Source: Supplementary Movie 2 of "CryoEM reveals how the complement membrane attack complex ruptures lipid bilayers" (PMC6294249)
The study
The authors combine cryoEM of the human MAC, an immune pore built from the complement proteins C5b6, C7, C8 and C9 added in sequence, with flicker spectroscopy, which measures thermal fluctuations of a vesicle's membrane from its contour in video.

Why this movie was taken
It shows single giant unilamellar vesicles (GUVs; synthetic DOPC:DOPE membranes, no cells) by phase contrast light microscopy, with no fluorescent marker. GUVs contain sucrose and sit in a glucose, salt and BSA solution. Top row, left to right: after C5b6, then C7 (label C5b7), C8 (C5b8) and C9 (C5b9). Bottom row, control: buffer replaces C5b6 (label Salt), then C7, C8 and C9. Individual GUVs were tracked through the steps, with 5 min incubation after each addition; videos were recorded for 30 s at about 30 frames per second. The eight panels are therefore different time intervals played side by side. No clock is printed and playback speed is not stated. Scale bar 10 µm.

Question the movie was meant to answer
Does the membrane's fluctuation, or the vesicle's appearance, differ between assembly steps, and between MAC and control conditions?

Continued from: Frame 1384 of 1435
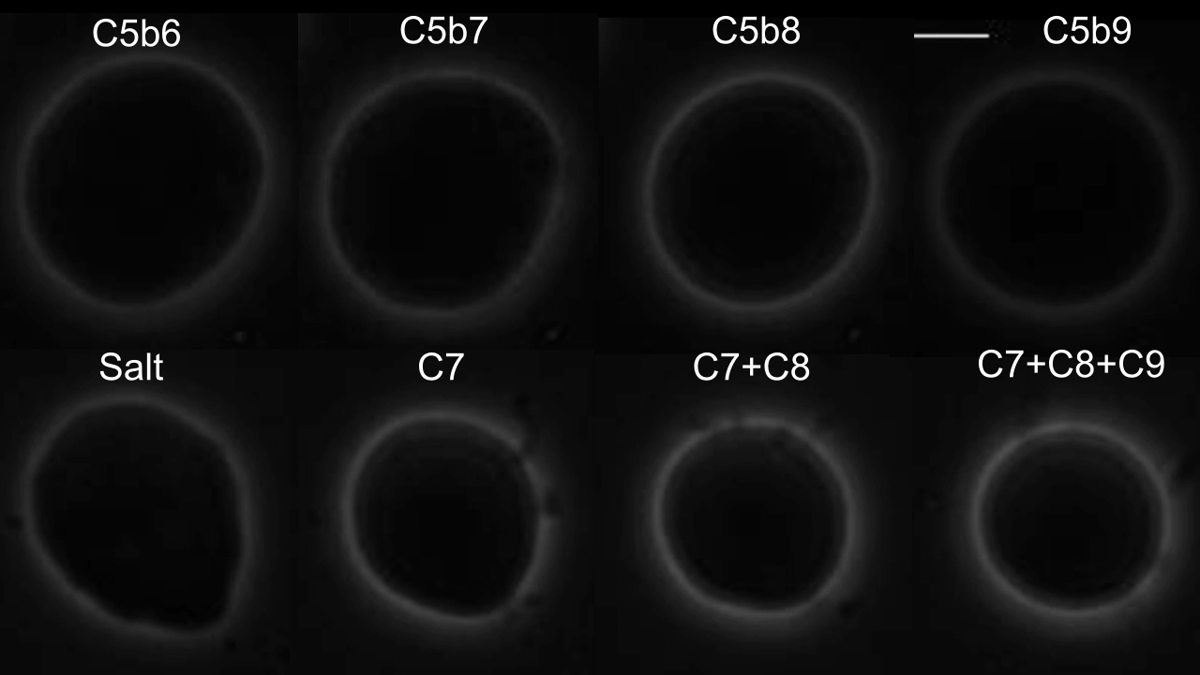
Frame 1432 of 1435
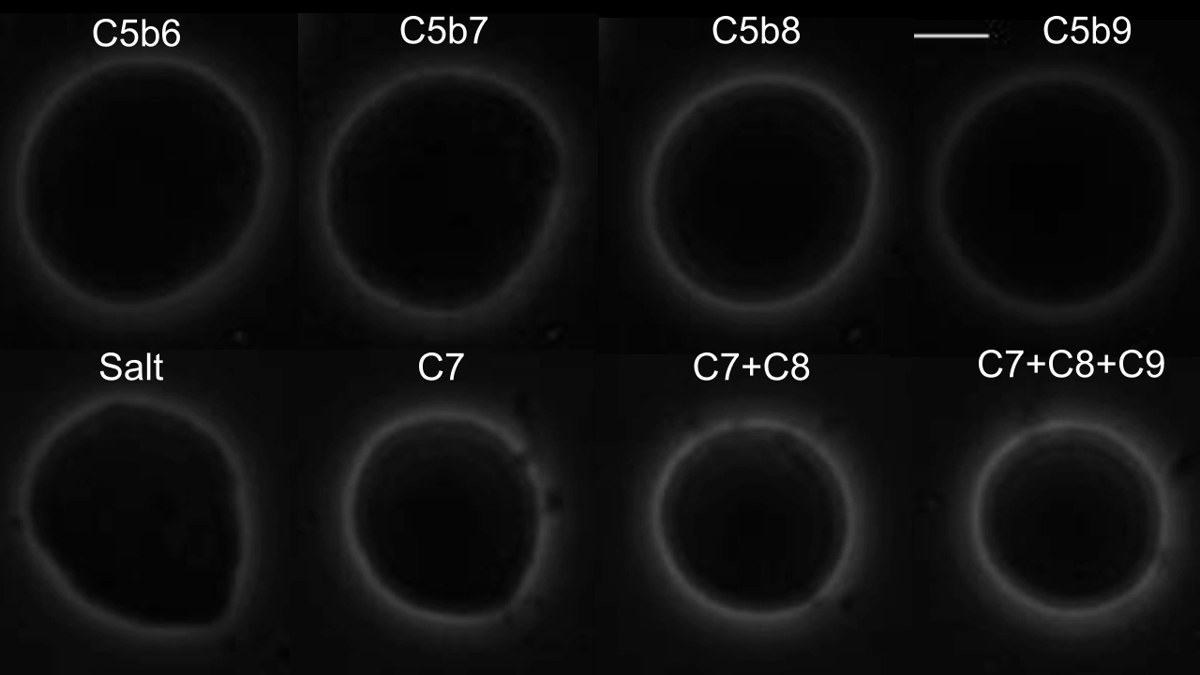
The slack membranes are still exchanging bends as the movie ends. The salt vesicle's flat slope fills into a fuller shoulder beside a blunt, slightly peaked crown, and the dip beside its lobe smooths into a flat underside with a sharp corner, so that inward bend was transient too. C5b7's flat top domes while its shoulder and faintly hollow flank persist; C5b6 keeps its blunt corner, and the C7 control's bulge sharpens. Small bodies at the C7 rim stay with it, which fits attached lipid.

C5b8, C5b9 and both later controls show no clear shape change, and C5b9 stays intact with its faint rim. Their flicker still differs: about 0.26% of the radius in C5b8 and 0.14% in C5b9, against 0.51% in C7+C8 and 0.42% in C7+C8+C9. Both rows quieten, but the MAC row much more, and C5b8 does so while still slightly elongated, so lost spare area alone does not account for it. The published contour analysis, as I recall it, separated what we cannot: C6 and C7, bound to the outer leaflet, lowered the energy of bending, while C8 and C9, crossing the bilayer, stiffened it. C5b7's slack and C5b8's stillness both fit that, but so would low tension in the first and high tension in the second.

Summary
Each vesicle is a bare bilayer that thermal energy bends against stiffness and tension, so visible motion depends strongly on spare membrane area. Throughout frames 1–1432 the salt vesicle fluctuates most. Its crown and flanks flatten, peak or hollow and then recover, often within tens of frames, while its overall elongation changes more slowly, peaking near frames 667–685 and falling by about 955. One lower corner, about 2.4 times as curved as the vesicle's average, never leaves its place. C5b6 and C5b7 also bend reversibly: C5b7 repeatedly softens and rebuilds one shoulder above a flattened flank (softened at 502, rebuilt by 528; rounded near 587, rebuilt by 610). The C7 control keeps a gently flexing bulge, C7+C8 and C7+C8+C9 flicker faintly, and C5b8 and C5b9 are the stillest. C5b8 is not round: it keeps an axis ratio of about 1.07 along the same direction as C5b6 and C5b7. None of the vesicles visibly ruptures. MAC assembly itself, known from other work to proceed from outer-leaflet binding to bilayer crossing by C8 and C9, is below this resolution. Panels are separate recordings, so protein addition and shape changes between steps were not filmed. Each image is held for about four frames, giving some 350 distinct images.

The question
Yes for these vesicles; a MAC effect is suggested but not proved. The typical wander of the outline over the whole movie, as a percentage of the radius, is about 1.5 in salt, 0.7 in C7, 0.56 in C7+C8 and 0.44 in C7+C8+C9. In the MAC row it is about 0.7 in C5b6, 0.9 in C5b7, 0.3 in C5b8 and 0.2 in C5b9. The control row quietens in steps, most of it between salt and C7; the MAC row stays slack through C7 and then drops about threefold at C8. C5b8 and C5b9 are quieter than their controls in every interval, also in absolute size (about 46 and 36 nm against 74 and 57 nm). C5b8's largest-scale undulation also loses memory from one image to the next, whereas C5b7's lasts for several, so its membrane is pulled back faster as well as less far. Because C5b8 is at least as elongated as the later controls, lost spare area alone does not explain this; higher tension or a stiffer bilayer would. One vesicle per row cannot establish the cause, and tension and bending rigidity were not separated here. The published contour analysis, as I recall, found easier bending after C6 and C7, then stiffening with C8 and C9, and the pattern is compatible with that.

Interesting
The C5b9 rim is faint yet continuous, about half as strong above background as C5b8's, and dims by roughly 6% more over the movie while the later control rims hold steady. Sucrose and glucose may have partly exchanged through pores without lysis. Moderately likely; the C5b9 rim is also broader, so focus could explain both. Size-graded fluorescent dyes and focus series, with and without C9, would test this.

The control vesicle shrinks from about 31 µm across in salt to 27 with C7 and 26 with C7+C8 and C7+C8+C9, and one body at the C7 rim slides about 4 µm along it while staying close, as lipid attached to a fluid membrane would. Membrane may have been lost into such bodies, or water lost osmotically. The size difference is clear if this is one GUV; its cause is uncertain. A lipid dye, three-dimensional volume and area measurements, and buffer-only additions would distinguish these. The body near C7+C8 is different: it drifts in from about 8 µm away and is probably a particle.

The salt lobe keeps its position to within a few degrees, and a weaker corner sits at the same place with C7 and faintly with C7+C8. A stationary body lies about 3 µm outside it in salt. Local attachment or chamber contact could hold it; a slow mode is less likely, because the lobe outlasts changes in overall elongation. The C5b6/C5b7 shoulder is a similar bias and appears before C7. The persistence is clear; the cause is a guess. Confocal imaging, micropipette-held vesicles and longer recordings would test it.

